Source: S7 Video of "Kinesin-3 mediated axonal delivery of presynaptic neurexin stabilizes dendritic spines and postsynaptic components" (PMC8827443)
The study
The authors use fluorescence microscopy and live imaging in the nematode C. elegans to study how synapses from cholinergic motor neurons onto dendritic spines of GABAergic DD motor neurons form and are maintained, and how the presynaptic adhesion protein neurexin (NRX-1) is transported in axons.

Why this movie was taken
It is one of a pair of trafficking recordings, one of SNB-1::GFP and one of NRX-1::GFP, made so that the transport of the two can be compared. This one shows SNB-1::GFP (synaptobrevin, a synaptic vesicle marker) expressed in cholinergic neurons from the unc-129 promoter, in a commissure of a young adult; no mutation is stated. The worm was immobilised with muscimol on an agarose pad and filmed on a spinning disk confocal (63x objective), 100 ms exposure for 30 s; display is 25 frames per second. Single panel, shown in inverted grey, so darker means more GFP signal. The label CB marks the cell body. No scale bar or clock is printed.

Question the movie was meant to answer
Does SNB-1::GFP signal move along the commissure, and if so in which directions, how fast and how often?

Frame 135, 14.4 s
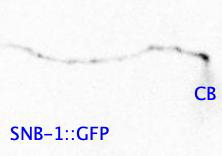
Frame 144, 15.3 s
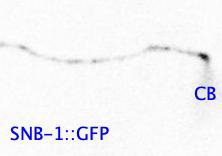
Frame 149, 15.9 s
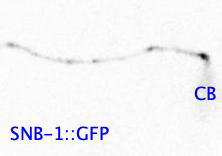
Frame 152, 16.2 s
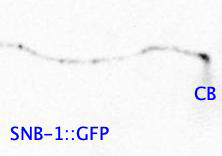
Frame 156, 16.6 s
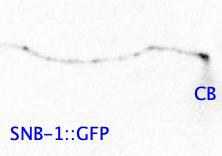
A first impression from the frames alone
A bright outgoing carrier meets a dim incoming one, and the bright signal then snaps back toward the soma. Seen: the outgoing punctum is the strong one until about 15.4 s and blends with a weak incoming signal at 15.6-15.9 s. By 16.2 s the strong punctum is back near where it was at 15.3-15.4 s, and only weak signal goes outward. The return step between 15.9 and 16.2 s looks faster than the steady runs elsewhere, and a slow creep follows it. Simple passing on separate tracks predicts that brightness stays with direction, as it does at 17.1 and 23.8 s; here it changes sides. Inference: the outgoing carrier may have been turned back by contact, cargo may have transferred, or a stretched carrier or tether may have recoiled. Dimming near the field edge and brief overlap weaken the brightness comparison.

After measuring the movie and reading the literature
Two vesicle carriers probably cross; no snap-back seen
A bright vesicle carrier that seemed to spring back toward the cell body is best read, in this single event, as two carriers of similar brightness passing each other, although two blended frames mean that an instant rebound cannot be excluded.

What cannot be tested comes first. This is one event, its two carriers are unresolved for two frames, and no label follows either through the overlap. Passing and an instant mutual rebound draw the same lines.

The first reader saw a bright outgoing SNB-1::GFP carrier meet a dim incoming one, after which the bright signal seemed to jump back toward the cell body. The frames do look like that. The kymograph does not support the jump. A separate incoming carrier is resolved from frame 144, while the outgoing one is still about 22 px away. They blend at 148-149 and separate at 150. The supposed fast return runs at 2.87 px per frame, below the fastest step of 8 of 10 runs though above every run's median. Both carriers are about 25% faster after the meeting.

Is it passing or rebound? A fit to frames 144-151 is best with no contact time, and two frames of contact doubles the error. None of three measured turns in this movie both enters and leaves at full speed; these were not contact turns. In 2 of 2 measured meetings between unequal carriers, the brighter one keeps its direction, although brightness itself was not constant in one of them. Published reversals away from microtubule ends are below 2% of tracks (PMC7873188). I put passing at about 88%.

Brightness is weaker evidence than I first wrote. One control carrier (frames 218-242) dims distally to 0.65, enough to explain the apparent swap. Another is inconclusive, a third contaminated and going the other way, and a fourth never travels far enough. Without edge correction, rebound needs smaller brightness changes than passing, and a transfer of cargo would also conserve the total. Compared at the same position, however, the incoming carrier is brighter on both sides (1186 against 977, and 1696 against 1247), which weakly favours passing.

The slow creep is seen, and starts about 1 um beyond the meeting. Its cause is untested; pauses at microtubule ends are known in these neurons.

The NRX-1::GFP movie has no comparable meeting. S12E Fig appears to plot this same recording, mirrored, with the meeting as an X near its edge. Fig 4 and S11 Fig show no vesicle movement, and the text does not discuss the event. Reversal after a head-on collision has been reported elsewhere (PMC10645962). The snap-back is not supported, and nothing supported is left as new.

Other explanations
1. Mutual rebound on contact. FOR: without edge correction, its brightness changes are smaller (bright 1470 to 1696, dim 1186 to 977) than passing requires (1470 to 977, 1186 to 1696); zero contact time is kinematically identical to passing. AGAINST: both must turn within about one frame and leave at full speed, unlike 3 of 3 measured turns, which were not contact turns; position-matched brightness. About 6%.
2. Cargo transfer while passing. FOR: the outgoing loses about 490 and the incoming gains about 510, total unchanged. AGAINST: a fall-off like that of the frame 218-242 carrier (1795-1887 to 1188, 0.65) explains both. About 4%.
3. Elastic recoil of a stretched carrier or tether. AGAINST: a separate incoming carrier precedes the meeting; step within range. About 1%.
4. Drift or duplicate frames. AGAINST: static bands vertical, no duplicates. Below 1%.
Fall-off controls: 1 clear (frames 218-242). The frame 203-222 carrier is inconclusive (798 at arc <9, 988 at 16-24, 766 at 24-32); its earlier larger rise was contaminated by a carrier paused at arc 15. The frame 51-63 carrier goes the other way (1221 in one frame, then 455-638), contaminated by a neighbour. The frame 40-53 carrier is flat from arc <9 to 9-16 and never goes farther. Static signal is 1.9x lower distally, which may be biology.
The creep: contact, a microtubule end or an obstacle are all untested.

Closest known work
Nearest: PMC8827443 (source, opened), which plots the event without comment.
PMC7873188 (opened): C. elegans motor neuron synaptic vesicle precursors traverse or pause at the same positions; reversals are rare (<5% at microtubule ends, <2% elsewhere). Same cargo class and organism; passages read do not analyse meetings. It cites Che 2016, "Cargos slow down when crossing stationary organelles" (not opened).
PMC4199485 (opened): bidirectional GFP-RAB-3 kymographs in C. elegans PLM neurons; different neuron and marker.
PMC10645962 (opened): label-free imaging; one cargo changed direction after a head-on collision. Resembles the reader's inference, but not in a worm axon.
PMC6823667 (abstract only): review of crowding.
Left as new: nothing supported.

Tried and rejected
Two-Gaussian fits through the overlap were unstable at frames 147-149. Raw brightness cannot separate passing from rebound. My first fall-off control using the frame 203-212 carrier (twofold rise) is withdrawn: with a local baseline it is inconclusive, because it passes a carrier paused at arc 15. Defocus as the cause of fall-off is not supported: perpendicular width is unchanged (4.5 px). A dwell at contact of 2 frames or more fits at least twice as badly as none. Contact-induced slowing: too few cases to test.

